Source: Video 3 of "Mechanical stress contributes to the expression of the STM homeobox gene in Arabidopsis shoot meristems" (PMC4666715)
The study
The authors ask whether mechanical stress, besides the hormone auxin, influences expression of SHOOT MERISTEMLESS (STM), a master regulator of meristem identity, in the Arabidopsis shoot apical meristem. They perturb mechanics by compression, by killing a few cells, or by drugs, and follow fluorescent reporters.

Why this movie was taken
It is the local perturbation test. A few cells of one living meristem are ablated (with a needle in the related figure), which is predicted to change the stress pattern around the wound. Plants were grown in vitro on the auxin transport inhibitor NPA to give a naked meristem without organs, then moved off the drug. The only marker shown is pSTM::CFP-N7, a nuclear CFP driven by the STM promoter, imaged by confocal microscopy. Colours show CFP intensity, from black/blue (low) through red and orange to white (high). Single panel, five frames, from "Before" to a last label that appears to read 30 h. Scale bar 20 µm. The ablation site is not marked in the first or last frame.

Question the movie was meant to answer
Does STM promoter activity change after a local ablation, and if so, where and when?

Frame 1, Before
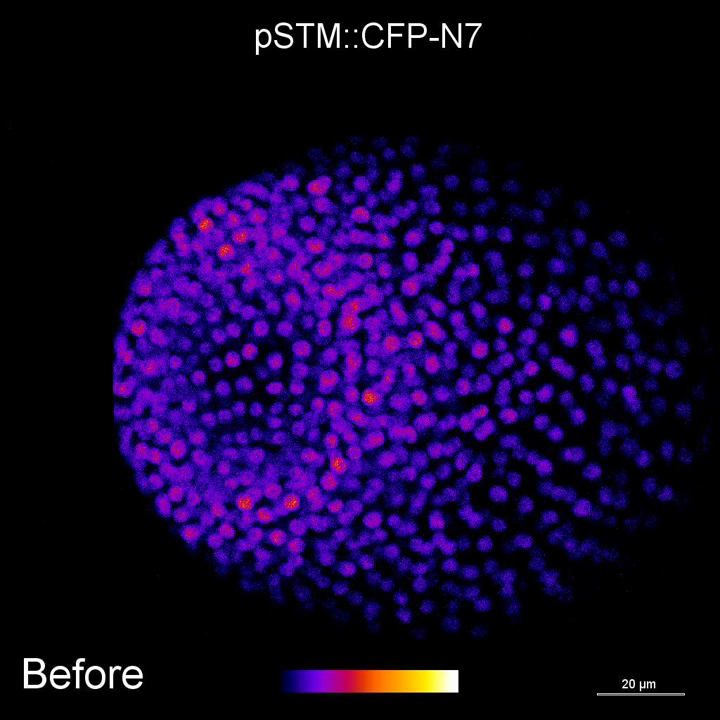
The shoot apical meristem is a dome of small dividing cells that supplies the stem and, on its flanks, new organs. STM, a KNOX homeodomain transcription factor, keeps these cells undifferentiated; in normal meristems it is switched off where auxin accumulates and organs start, and is often strong in the creased boundary beside them. NPA blocked the auxin transport that positions organs, so this dome is still smooth, with no bulges or creases to impose their own STM pattern. Its epidermis is thought to bear tension from turgor beneath it. Killing a few cells should break that load-bearing skin and redirect tension circumferentially around the gap, which tests whether stress alters STM expression, although wounding could also act through auxin or damage signals.

Before ablation, the STM promoter is active at low to moderate levels in nuclei across the dome, as expected of meristem tissue. Cells differ modestly, with scattered stronger nuclei but no focused patch. A broad, stronger band surrounds a region of weaker, well-separated nuclei, perhaps the summit, and signal fades down one flank; overlapping cell layers and depth may contribute to both. Because CFP must be made and mature, and then persists, it will report promoter changes with a delay, and decreases especially slowly.

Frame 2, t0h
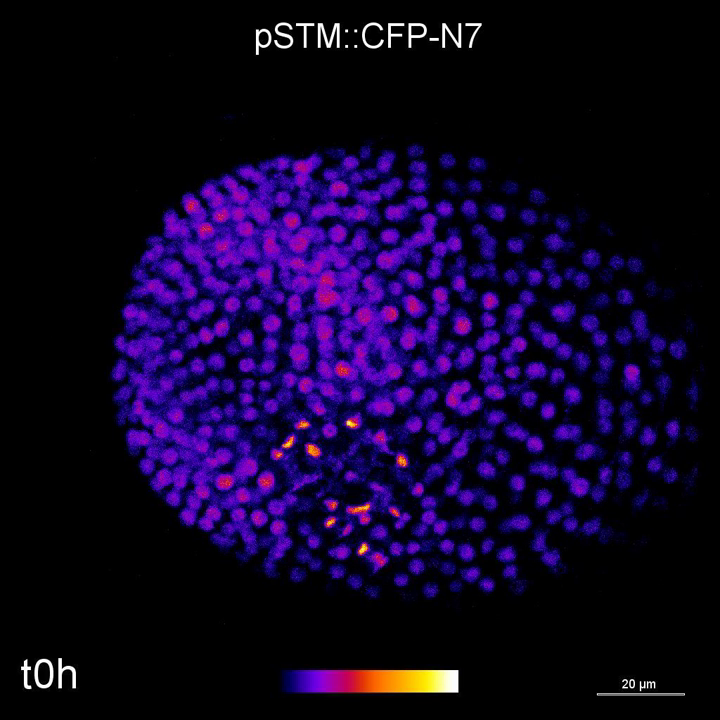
The needle has killed a patch of cells on the flank of the dome, breaking the epidermis there. In place of evenly spaced round nuclei there is now a roughly 30 µm patch of faint, smeared signal, probably CFP released from ruptured nuclei, with small, angular, very bright nuclei scattered in and around it.

That brightness is unlikely to be STM induction, because transcription, translation and CFP maturation could not raise the signal this much within minutes. More likely, punctured or crushed cells lost turgor and their nuclei shrank, packing existing CFP into a smaller volume; autofluorescence from damaged material could add to it.

Intact nuclei just outside the wound keep their round shape and earlier, low-to-moderate signal, and the rest of the dome keeps its pattern. Tension should redirect around the gap almost at once, so the mechanical change probably already exists, while any promoter response has yet to show. These surviving neighbours, not the bright collapsed nuclei, are the cells to follow.

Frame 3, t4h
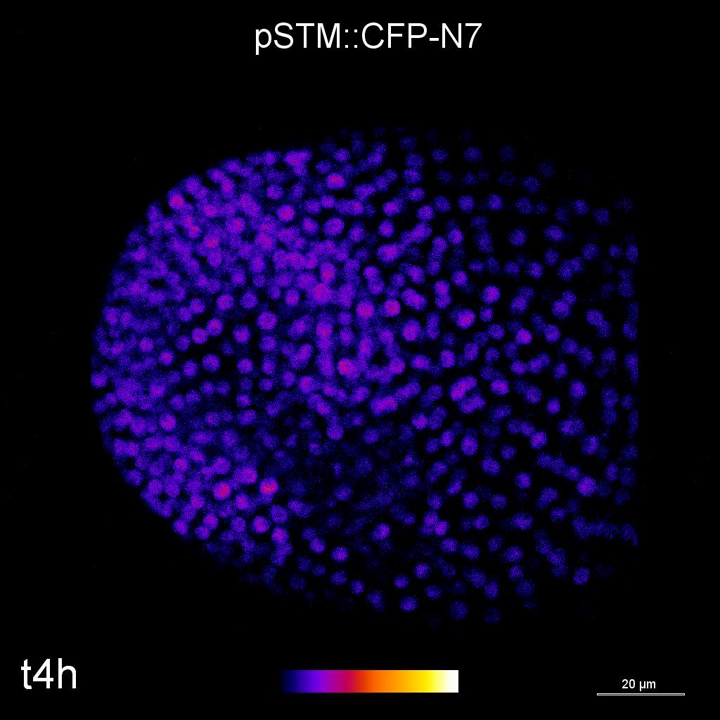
The wounded cells have probably finished dying, and the survivors show no STM promoter response yet. The shrunken, very bright nuclei of t0h are gone, leaving a dim patch with only faint nuclear signal, probably from deeper living cells or residual CFP. Their loss fits the earlier reading that the brightness was CFP concentrated in collapsing cells, which then leaked or was degraded.

Round nuclei bordering the patch form no brighter ring. The two strongest beside it were already strong at t0h, so they are not newly induced. Surviving nuclei are about a quarter dimmer, and by the same fraction next to the wound as far across the dome, so this is more likely bleaching or imaging than a local change in promoter activity.

Surviving cells have presumably carried redirected tension for four hours. If stress acts on STM, its effect is either slower than this or still hidden by CFP synthesis and maturation. The dome's visible flanks have moved slightly outward, consistent with growth, though a small tilt could contribute.

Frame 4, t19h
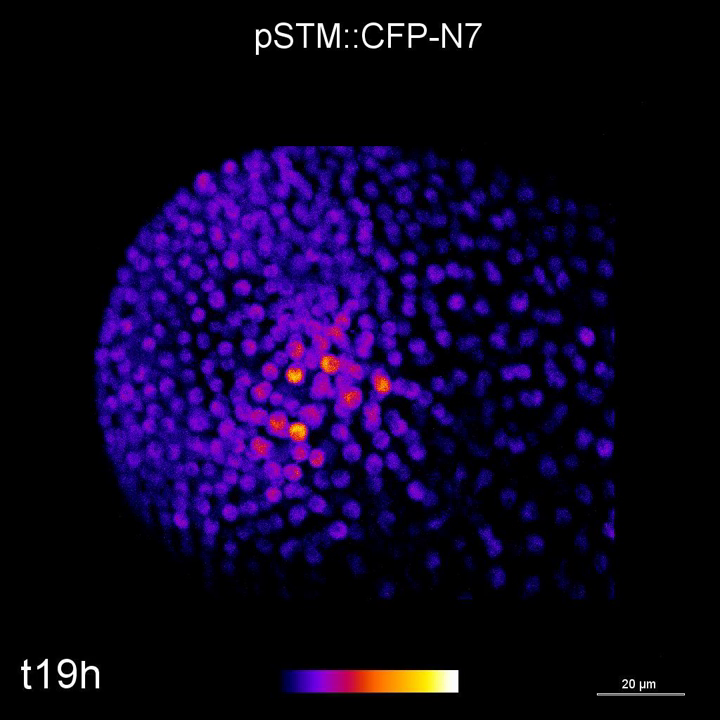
Living cells on the summit-facing side of the wound have now raised STM promoter activity. The strongest carry about twice as much CFP as any intact nucleus at 4 h, while most of the dome stays low to moderate. Unlike the collapsed nuclei at t0h, these are round and full-sized, and they appeared after that early brightness had gone, so new CFP synthesis is the likelier source.

The response is one-sided. Following the surrounding pattern of nuclei from 4 h places the ablated site just stemward of the strong cells, which lie mostly within about 20 µm of its estimated edge, in an uneven arc with intermediate neighbours. On the stemward side no nuclei have brightened, and those that can be matched are about 30% dimmer, perhaps partly from depth or tilt. Cells nearer the summit may therefore be more competent to raise STM, or differently stressed.

The stemward part of the wound is still dim, while moderate, round nuclei now occupy its summit side, either neighbours that moved or divided into the gap or deeper cells now reporting. Nuclei above and below the wound have moved apart as the tissue grew, so the gap has not simply been drawn shut. Cells immediately beside it changed too much to follow one by one.

The rise became visible somewhere between 4 and 19 h. Its place and delay fit redirected tension acting on STM transcription, but wound signals or locally altered auxin could give the same pattern.

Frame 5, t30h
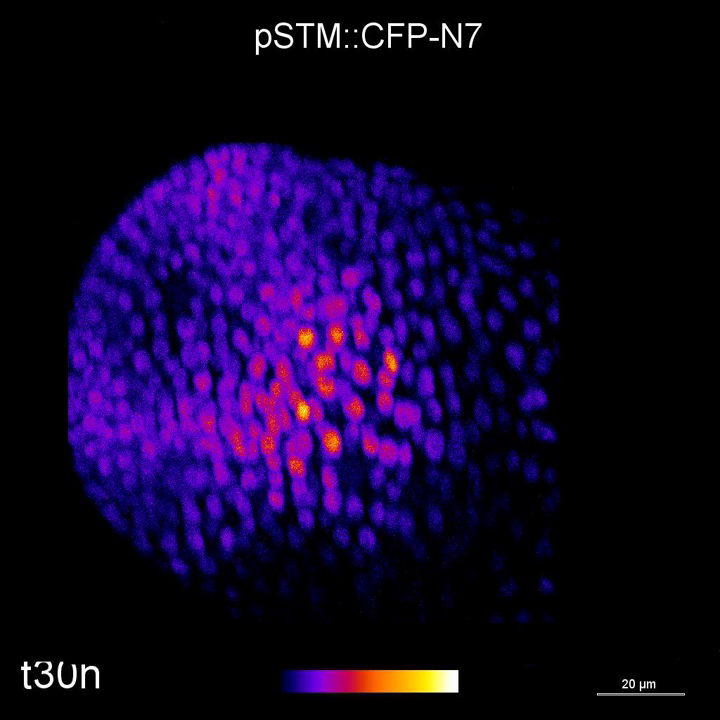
Cells on the summit-facing side of the wound are keeping STM promoter activity high, and more of them have joined the response. Roughly twice as many nuclei are strong as at 19 h, in a patch about 40 µm across, with intermediate nuclei grading into the low-signal dome. The brightest are about as strong as before. Several strong nuclei can probably be followed from 19 h at nearly unchanged strength, while some intermediate ones beside them have risen. Because division and growth would dilute stored CFP, this suggests continued synthesis, although some adjacent strong pairs could be daughters that inherited it.

The response is still patchy and one-sided. It now reaches into the summit-facing part of the wound site, where living cells have filled in, but the stemward part and the flank beyond it remain dim. A few nuclei on a distant flank are slightly stronger too, but far less so. Nuclei look elongated in one direction even far from the wound, so tilt or drift during scanning is likelier than wound-induced stretching, and it exaggerates the patch's spread.

The movie therefore shows a delayed, local, one-sided and lasting rise. It fits altered stress acting on STM, but without stress or auxin readouts it cannot exclude wound signals or auxin changes.

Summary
The shoot meristem is a turgid dome whose epidermis is thought to bear tension, while STM keeps its cells undifferentiated. Before ablation, the STM promoter was active at low to moderate levels across the dome, with no focused peak. At 0 h the needle killed a patch about 30 µm wide on the flank. Small, angular, very bright nuclei there were probably CFP concentrated in collapsing cells, since new protein could not build up so fast. By 4 h they had gone, leaving a dim patch; surviving nuclei were about a quarter dimmer everywhere, with no local increase. By 19 h, round, full-sized nuclei on the summit-facing side of the wound carried up to about twice as much CFP as any intact nucleus at 4 h, while the stemward side stayed dim. By 30 h roughly twice as many nuclei were strong, across about 40 µm, and the response reached into the refilled summit-facing part of the wound site. Redirected tension raising STM transcription would fit this slow, local response, but neither tension nor auxin was shown.

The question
The movie answers when and where clearly, and the cause not at all. After ablation, STM promoter activity rises in living cells beside the wound, on its summit-facing side rather than all around it. The rise becomes visible between 4 h (none) and 19 h (strong cluster), and it is maintained in more cells at 30 h. The pre-ablation frame shows no such focus, and the 0 h brightness should not be counted as induction. The true start may precede detection, because CFP needs time to accumulate. The strong cells at 19 h lie mostly within about 20 µm of the estimated wound edge, but cells at the edge itself cannot be matched one by one. This is one meristem, without an unwounded control. In other work, microtubules turn circumferential around such wounds even on NPA, as a tension change would predict, but the auxin carrier PIN1 also turns away from the wound within hours (PMC2957402). Damage signals, altered auxin or recovery from NPA therefore remain possible.

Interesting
1. The response is one-sided: cells toward the summit brighten strongly, while matched flank cells stemward of the wound dim by about 30% between 4 and 19 h. Cells nearer the summit may be more competent to raise STM, or the dome's curvature may make stress unequal around the wound. Confidence is fairly high for the asymmetry and low for its cause, since depth and tilt could deepen the flank's dimming. Membrane-marked 3D stacks, with wounds at several positions, would test it.

2. Neighbouring cells respond unequally: strong nuclei sit beside intermediate ones at 19 and 30 h. This could reflect local stress, cell-cycle stage, lineage or layer. I am confident of the patchiness, not its cause. Tracking segmented cells with a constitutive nuclear marker would test it.

3. Auxin may change too. In the companion DII-VENUS ablation movie, from another meristem, DII-VENUS rises around the wound by 4 h and widely by 24 h, as expected if auxin falls, although NPA removal or damage could contribute. That is earlier than the visible STM rise here, so low auxin could help it. Confidence is low; imaging both reporters in the same wounded and unwounded meristems would test it.

4. A distant flank also brightens slightly by 30 h. This could be renewed patterning after NPA removal, a weak long-range signal, or overlapping nuclei. Confidence is low. Unwounded meristems followed after NPA removal would help separate these.

